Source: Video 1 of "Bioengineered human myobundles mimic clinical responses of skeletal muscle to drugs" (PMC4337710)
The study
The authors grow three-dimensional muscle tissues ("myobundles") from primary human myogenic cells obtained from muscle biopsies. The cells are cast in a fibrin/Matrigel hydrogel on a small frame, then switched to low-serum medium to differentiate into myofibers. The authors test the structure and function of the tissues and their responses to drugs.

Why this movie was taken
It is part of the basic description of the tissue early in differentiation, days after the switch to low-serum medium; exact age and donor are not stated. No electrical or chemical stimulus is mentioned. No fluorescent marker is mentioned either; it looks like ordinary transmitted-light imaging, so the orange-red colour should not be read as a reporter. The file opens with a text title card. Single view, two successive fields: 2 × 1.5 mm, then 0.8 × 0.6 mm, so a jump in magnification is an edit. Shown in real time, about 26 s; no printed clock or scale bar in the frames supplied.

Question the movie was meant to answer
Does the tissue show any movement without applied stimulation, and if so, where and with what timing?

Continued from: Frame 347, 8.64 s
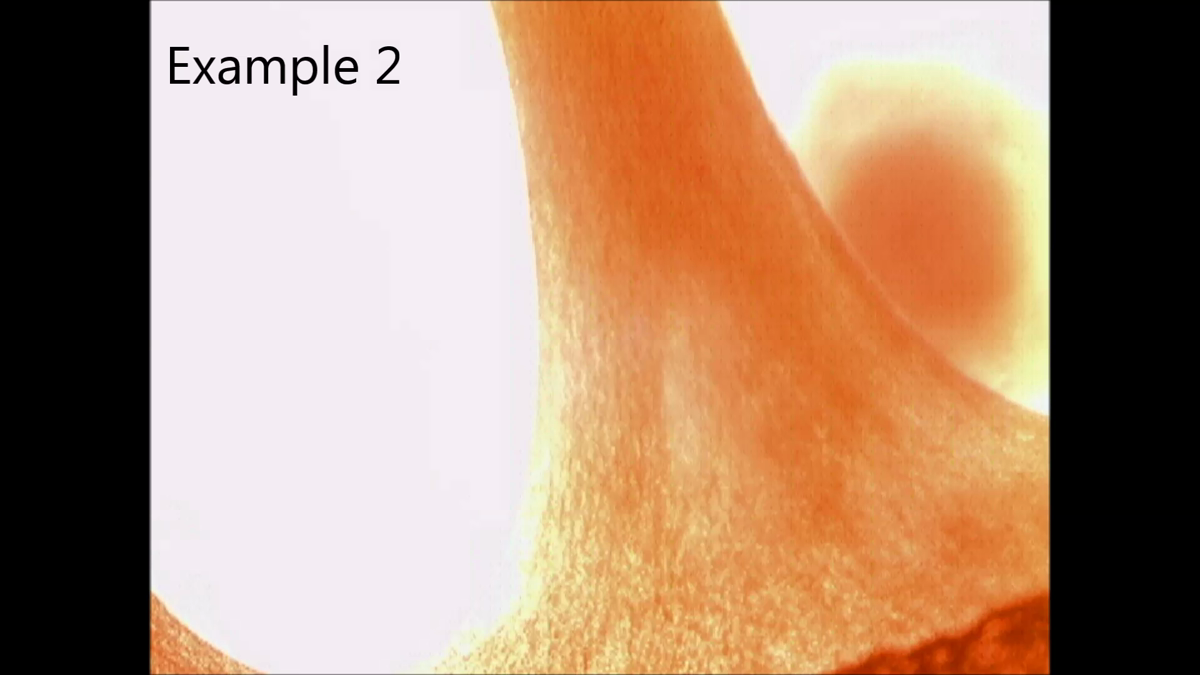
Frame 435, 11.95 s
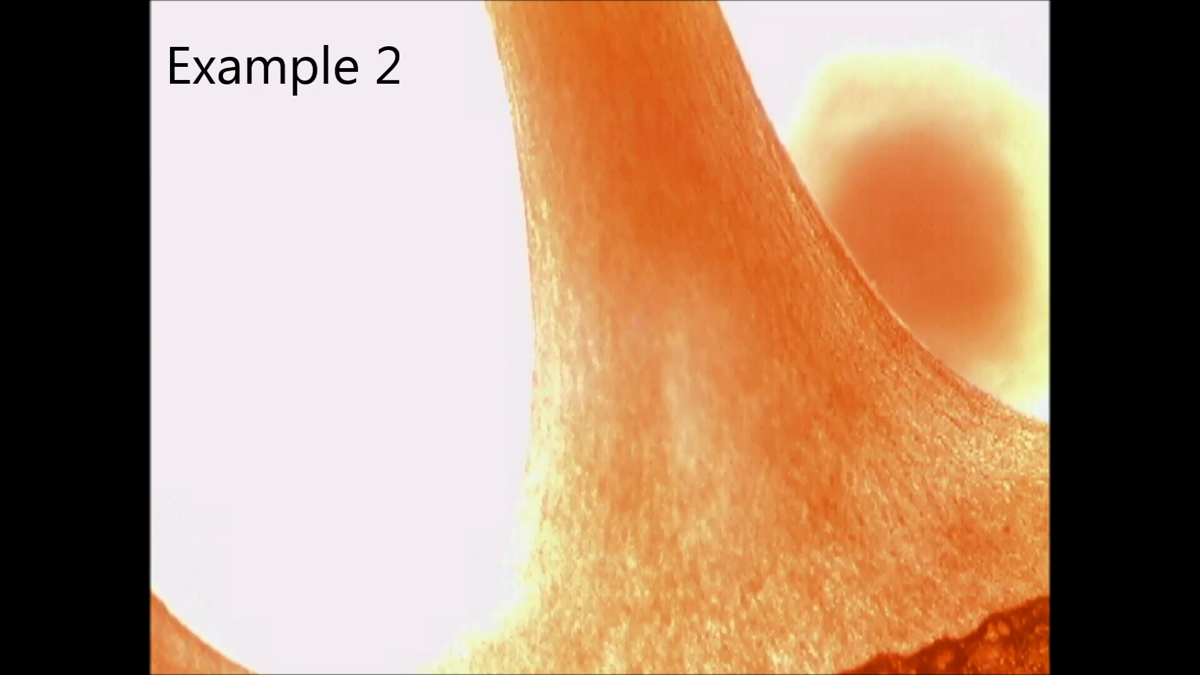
The second myobundle also twitches about twice a second. Once focus settles, pulls peak near 9.55, 10.05, 10.5, 11.0 and 11.5 s, with another rising at 11.95 s. Each carries both edges of the narrow stretch some 15-20 µm toward the flare and slightly toward the out-of-focus mass, which itself moves by only a few micrometres at most. The outward stroke takes a little over a tenth of a second and the return about twice as long, the asymmetry expected when myosin pulls quickly and relaxation waits on calcium clearance. The stroke toward the flare is therefore probably the contraction.

The displacement shrinks to a few micrometres within the flare. Tissue between the narrow stretch and the anchor must therefore shorten slightly at each beat, which places active muscle there, or at least stronger pull there than farther along.

The refocusing also reveals organisation. Fine streaks curve with the concave edge into the flare, and lengthwise streaks in the deeper flare were briefly sharp near 9.2 s. Alignment thus continues toward the anchor, which would let those myotubes pull directly on it.

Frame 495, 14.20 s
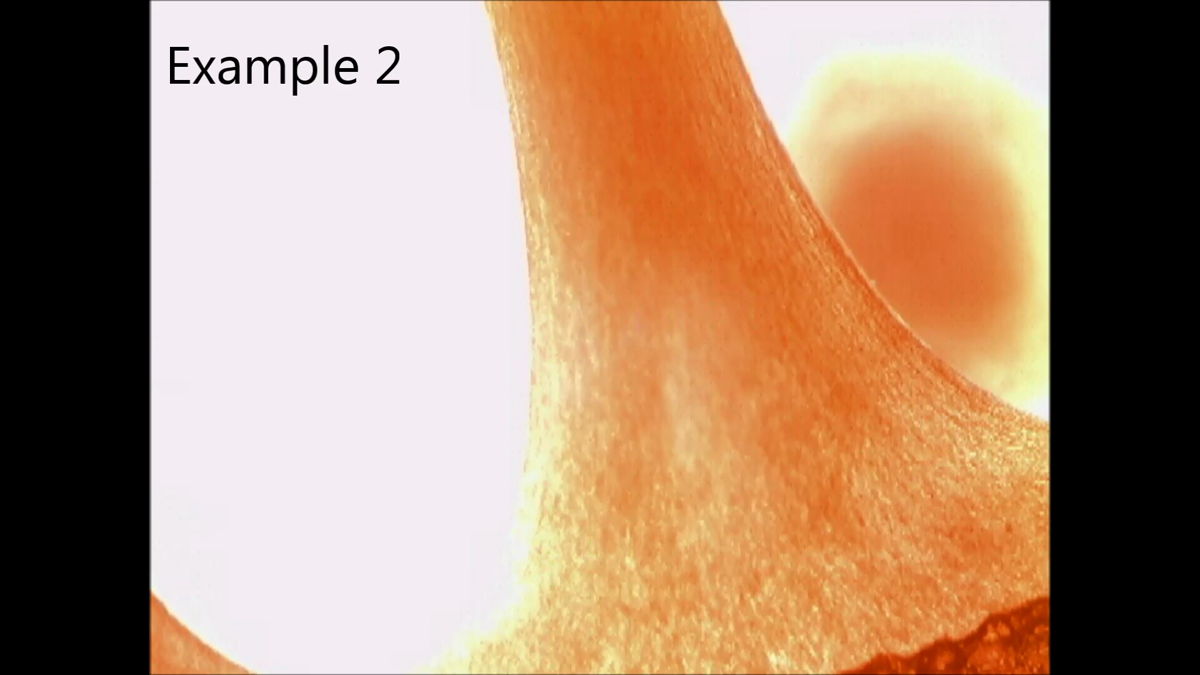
The second myobundle keeps twitching, but more weakly. Pulls peak near 12.0, 12.5, 13.05, 13.7 and 14.1 s, still about half a second apart, while the travel of the narrow stretch falls from about 20 µm to under 10 µm by 13-14 s. Both edges move together, and the out-of-focus mass shifts by no more than a few micrometres. The cord does not shorten or drift progressively.

Strength therefore changes while the rhythm does not. That fits a steady pacemaker process driving a varying number of myotubes, or a smaller calcium release at each beat, rather than a change in how often the tissue is excited. Less simultaneous firing would also weaken the summed pull, and opposing pull from muscle out of view could cancel some of the movement; displacement alone cannot separate these.

Movement still fades toward the flare, as expected where the tissue is held by its anchor. The streaks along the concave margin keep their course, consistent with steady resting tension beneath the beats.

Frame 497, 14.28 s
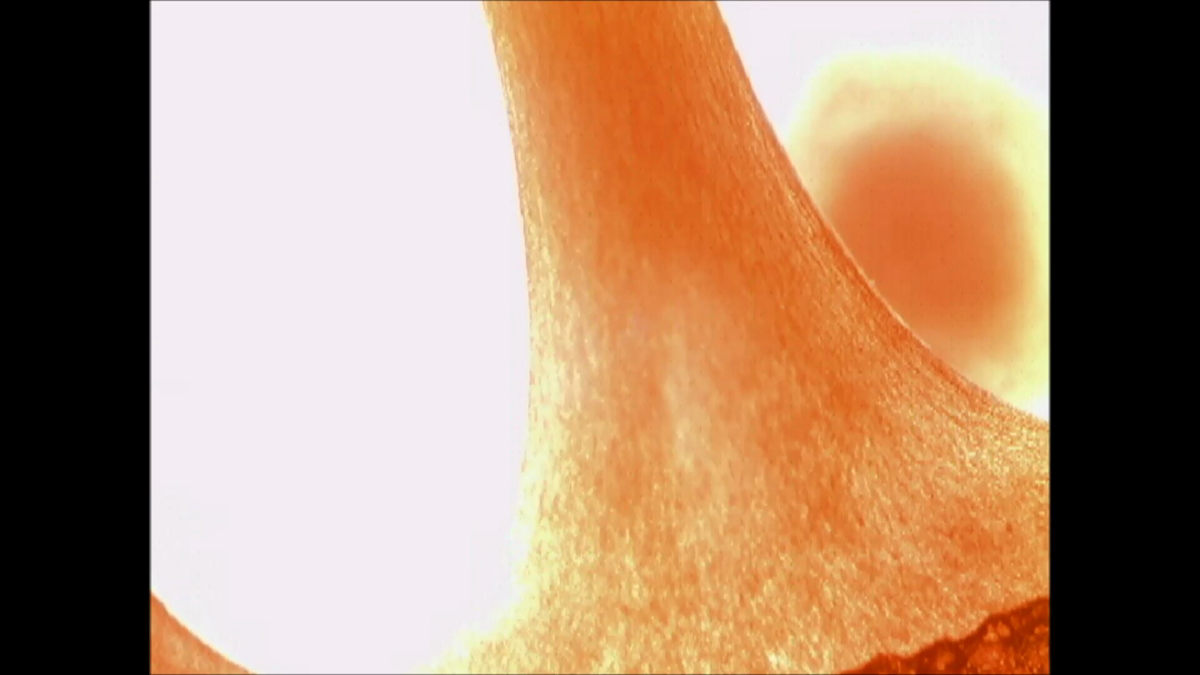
The second myobundle is relaxing from a twitch here. Within about 80 ms its narrow stretch shifts roughly 4-5 µm away from the out-of-focus mass, continuing a return that began after the pull near 14.1 s. Both edges move together, and the mass stays put, which argues against stage drift.

In this cord the quick stroke is toward the flare and the mass, so movement the other way is the release: calcium is cleared, cross-bridges detach, and tension in the gel draws the tissue back. The movement fades into the flare, as expected if tissue near the anchor is held. Only part of one cycle falls in so short an interval, so nothing new can be said about rate, but the direction and speed match the returns of the earlier beats.

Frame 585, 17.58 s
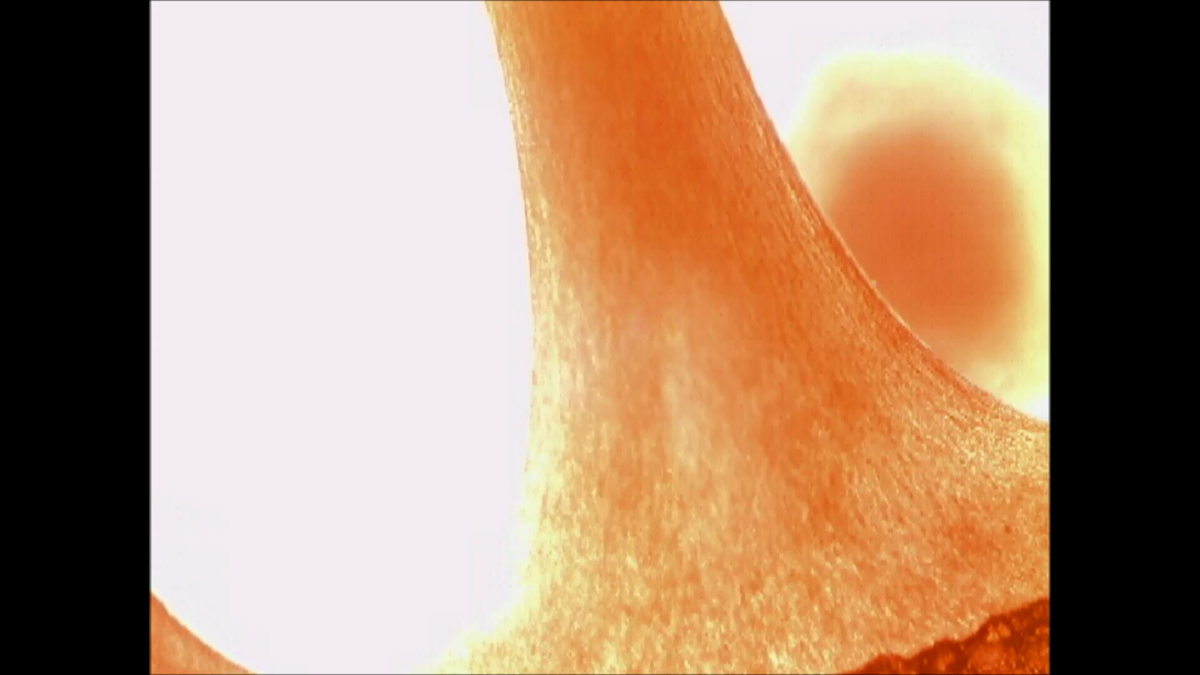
The second myobundle runs through seven more twitches, peaking near 14.6, 15.1, 15.6, 16.15, 16.55, 17.05 and 17.6 s, again about half a second apart. Its narrow stretch moves toward the flare and the out-of-focus mass and returns each time, by about 15 µm in the first few beats and by less than 10 µm in the last ones. Both edges move together with little change in width, while the mass moves by only a few micrometres.

The pull has recovered from its earlier weak spell and then declines again, with no matching change in rate. That waxing and waning suggests that the number of myotubes taking part, or how closely they fire together, varies from beat to beat around a steady rhythm. Complete returns rule out lasting remodelling: calcium clearance, cross-bridge detachment and gel tension reset the cord between beats. The flare's speckled tissue moves by only a few micrometres, which fits a region held by the anchor.

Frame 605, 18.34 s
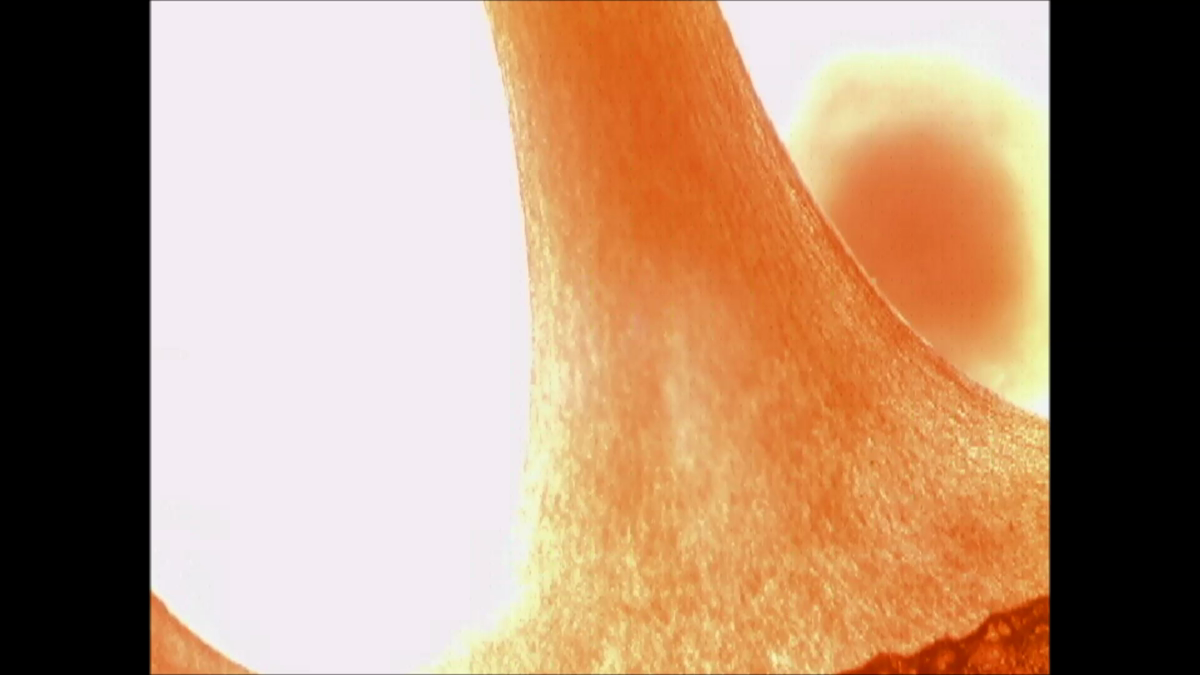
The second myobundle is still beating, but weakly. The narrow stretch eases back from the pull near 17.6 s, makes another of about 5-6 µm at about 18.1 s, half a second later, and is relaxing when the interval ends. These are the smallest beats of this view, yet their timing is unchanged.

Weak pulls at a steady interval again suggest that fewer myotubes take part, or that they fire less closely together, while whatever sets the rhythm continues. A smaller calcium release in the same myotubes would look alike.

In the last tenth of a second the flare's concave margin shifts several micrometres toward the out-of-focus mass. That is the direction of return after the 18.1 s pull, so passive release probably explains it, although the mass appears to shift by a similar amount and the movement is at the measurement limit.

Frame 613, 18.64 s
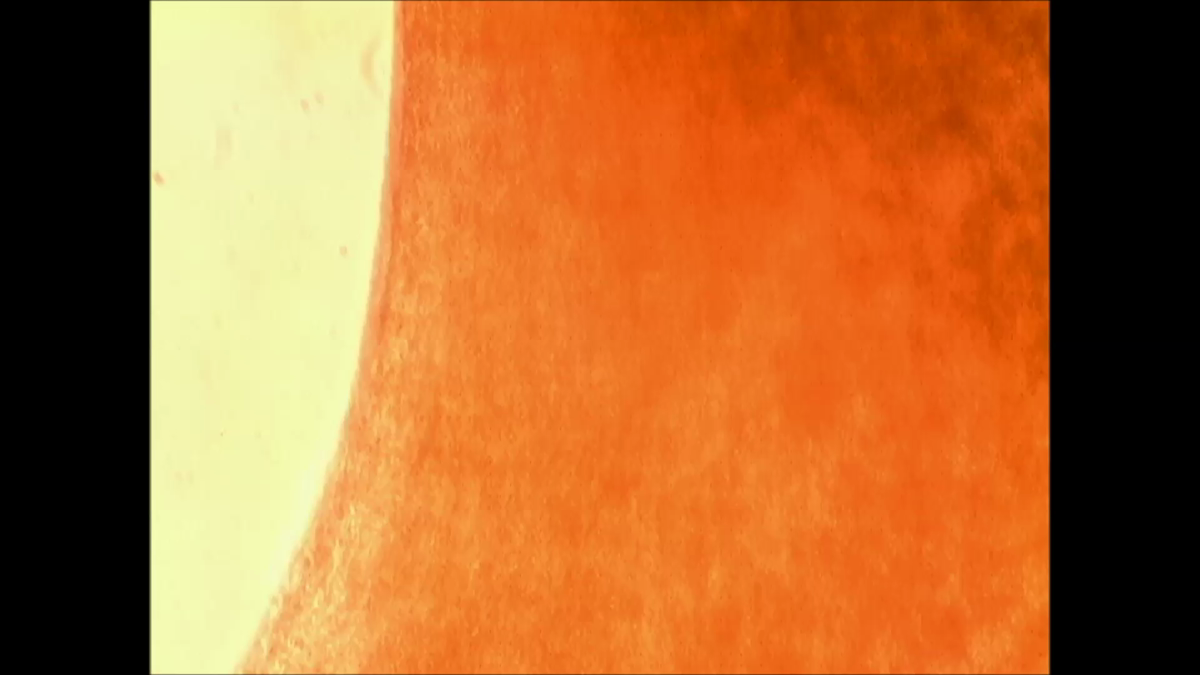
The view cuts to a closer field, presumably the stated 0.8 × 0.6 mm one, so the jump is not a contraction, and the second myobundle's relaxation cannot be followed further. Whether this is the second myobundle again is not stated, though the concave margin curving outward resembles its flare.

The tissue is now seen on a scale closer to that of its myotubes. Fine grain and short streaks follow the free edge and turn with it, supporting alignment of cells or matrix along lines of tension. Deeper in, thick, scattering tissue blurs the texture, so individual myotubes and striations are not resolved.

Over the first 0.2 s the free edge eases outward by about 5 µm, slowing as it goes, while a speck beside the tissue stays put. That would fit the last part of a relaxation, but exposure changes strongly and no pull has yet been seen at this scale. The specks provide a reference for drift, and unequal displacement of neighbouring texture could reveal local shortening that the wider view would miss.

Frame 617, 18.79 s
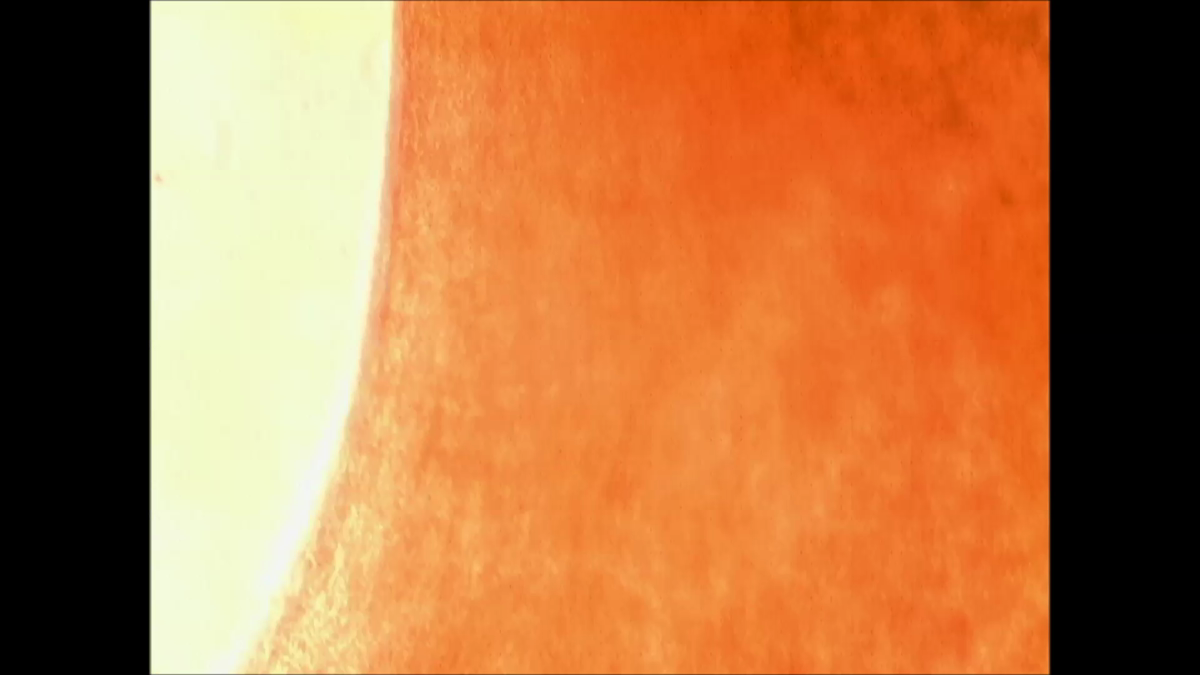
The tissue is not visibly contracting over this 0.15 s. The free edge, the grain beside it and the darker patches deeper in all hold position to within a few micrometres, with no patch pulled toward or away from its neighbours. The abrupt brightening brightens the cell-free medium as well, so it is a camera exposure change and says nothing about calcium or fibre thickness. A speck that survives the glare also stays put.

At this magnification, a pull of about 10 µm like those in the wider views would be obvious. In other engineered human muscle a twitch takes about 0.1 s to peak and another 0.15 s to relax halfway (PMC9745484), so this interval is long enough to show the start of a pull but too short for a whole twitch. The tissue is therefore probably between contractions, with calcium low and gel tension holding the edge's curve. Weak or deep fibres could still be active, since thick tissue blurs them and the bright exposure lowers contrast.

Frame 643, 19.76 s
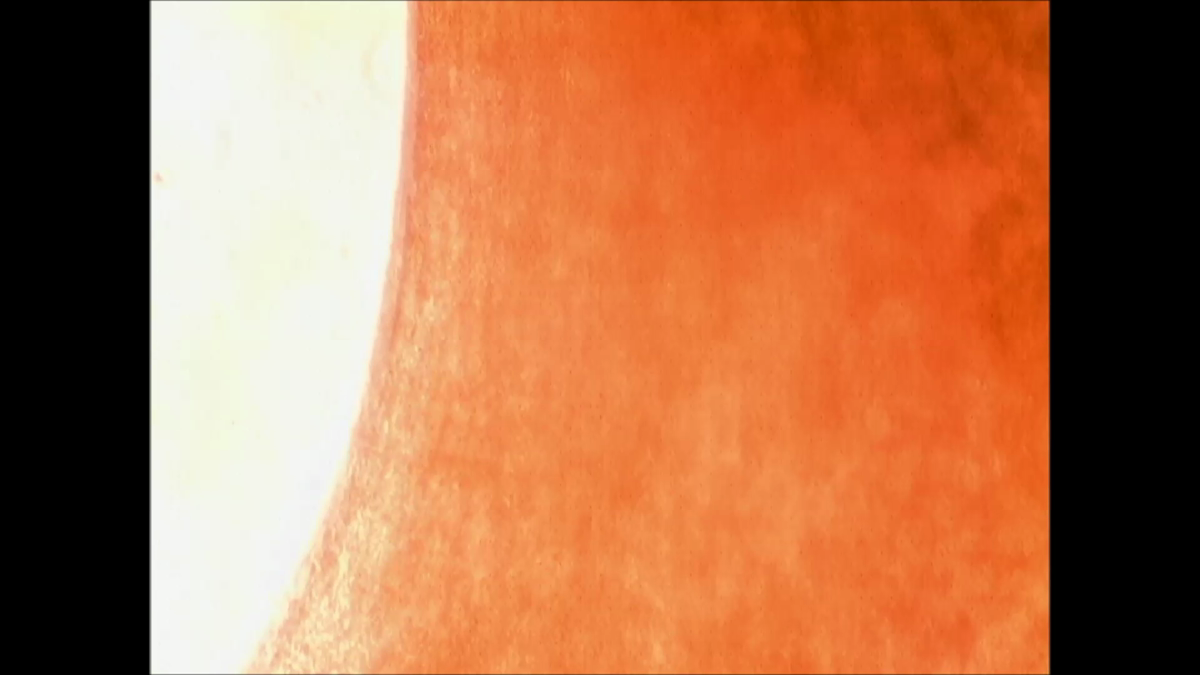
The tissue contracts, relaxes and contracts again with no stimulus described. The free edge starts inward just before 18.95 s, has moved about 15 µm in and a similar distance toward the flare by about 19.05 s, and is back by 19.4 s. A second pull begins near 19.6 s and reaches its height at about 19.75 s. A speck in the medium stays put, excluding drift.

The inward stroke takes about 0.2 s and the return about 0.35 s. This asymmetry identifies inward and flareward as the pull and outward as relaxation. Half of the return is over within about 0.15 s, close to other engineered human muscle (about 0.15 s, PMC9745484), so calcium clearance need not be unusually slow.

Pale patches deeper in move with the edge, and those nearer the flare peak slightly earlier. Darker tissue opposite the free edge appears and recedes in step, so it is probably tissue thickening or drawn into view. Shared timing fits near-synchronous firing, but dragging through the matrix could also produce it. The peaks are about 0.7 s apart; two cycles alone do not establish a rhythm.

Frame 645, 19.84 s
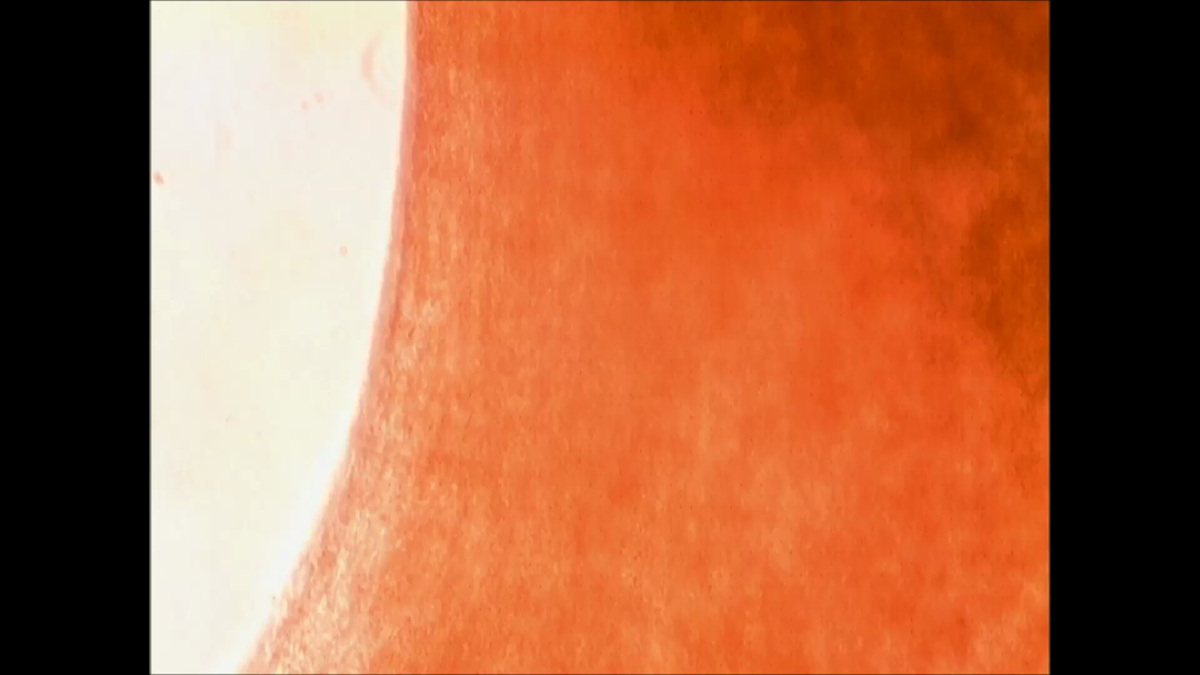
The tissue is at the turning point of its second pull. Over these 80 ms the free edge and the deeper pale and dark patches stay in register to within about 4 µm, as do the specks in the medium. The edge was still on its way in at about 19.6 s and reached its furthest point only at 19.75 s, so this is the brief crest between shortening and release, when attached cross-bridges just balance the stretched gel and edge. The deeper patches nearer the flare are already easing back by a few micrometres.

The deep tissue darkens strongly, but the cell-free medium dims too and faint specks reappear in it, so this step is an exposure change, not bunching of myotubes. It does not bear on the darkening that comes and goes with each contraction.

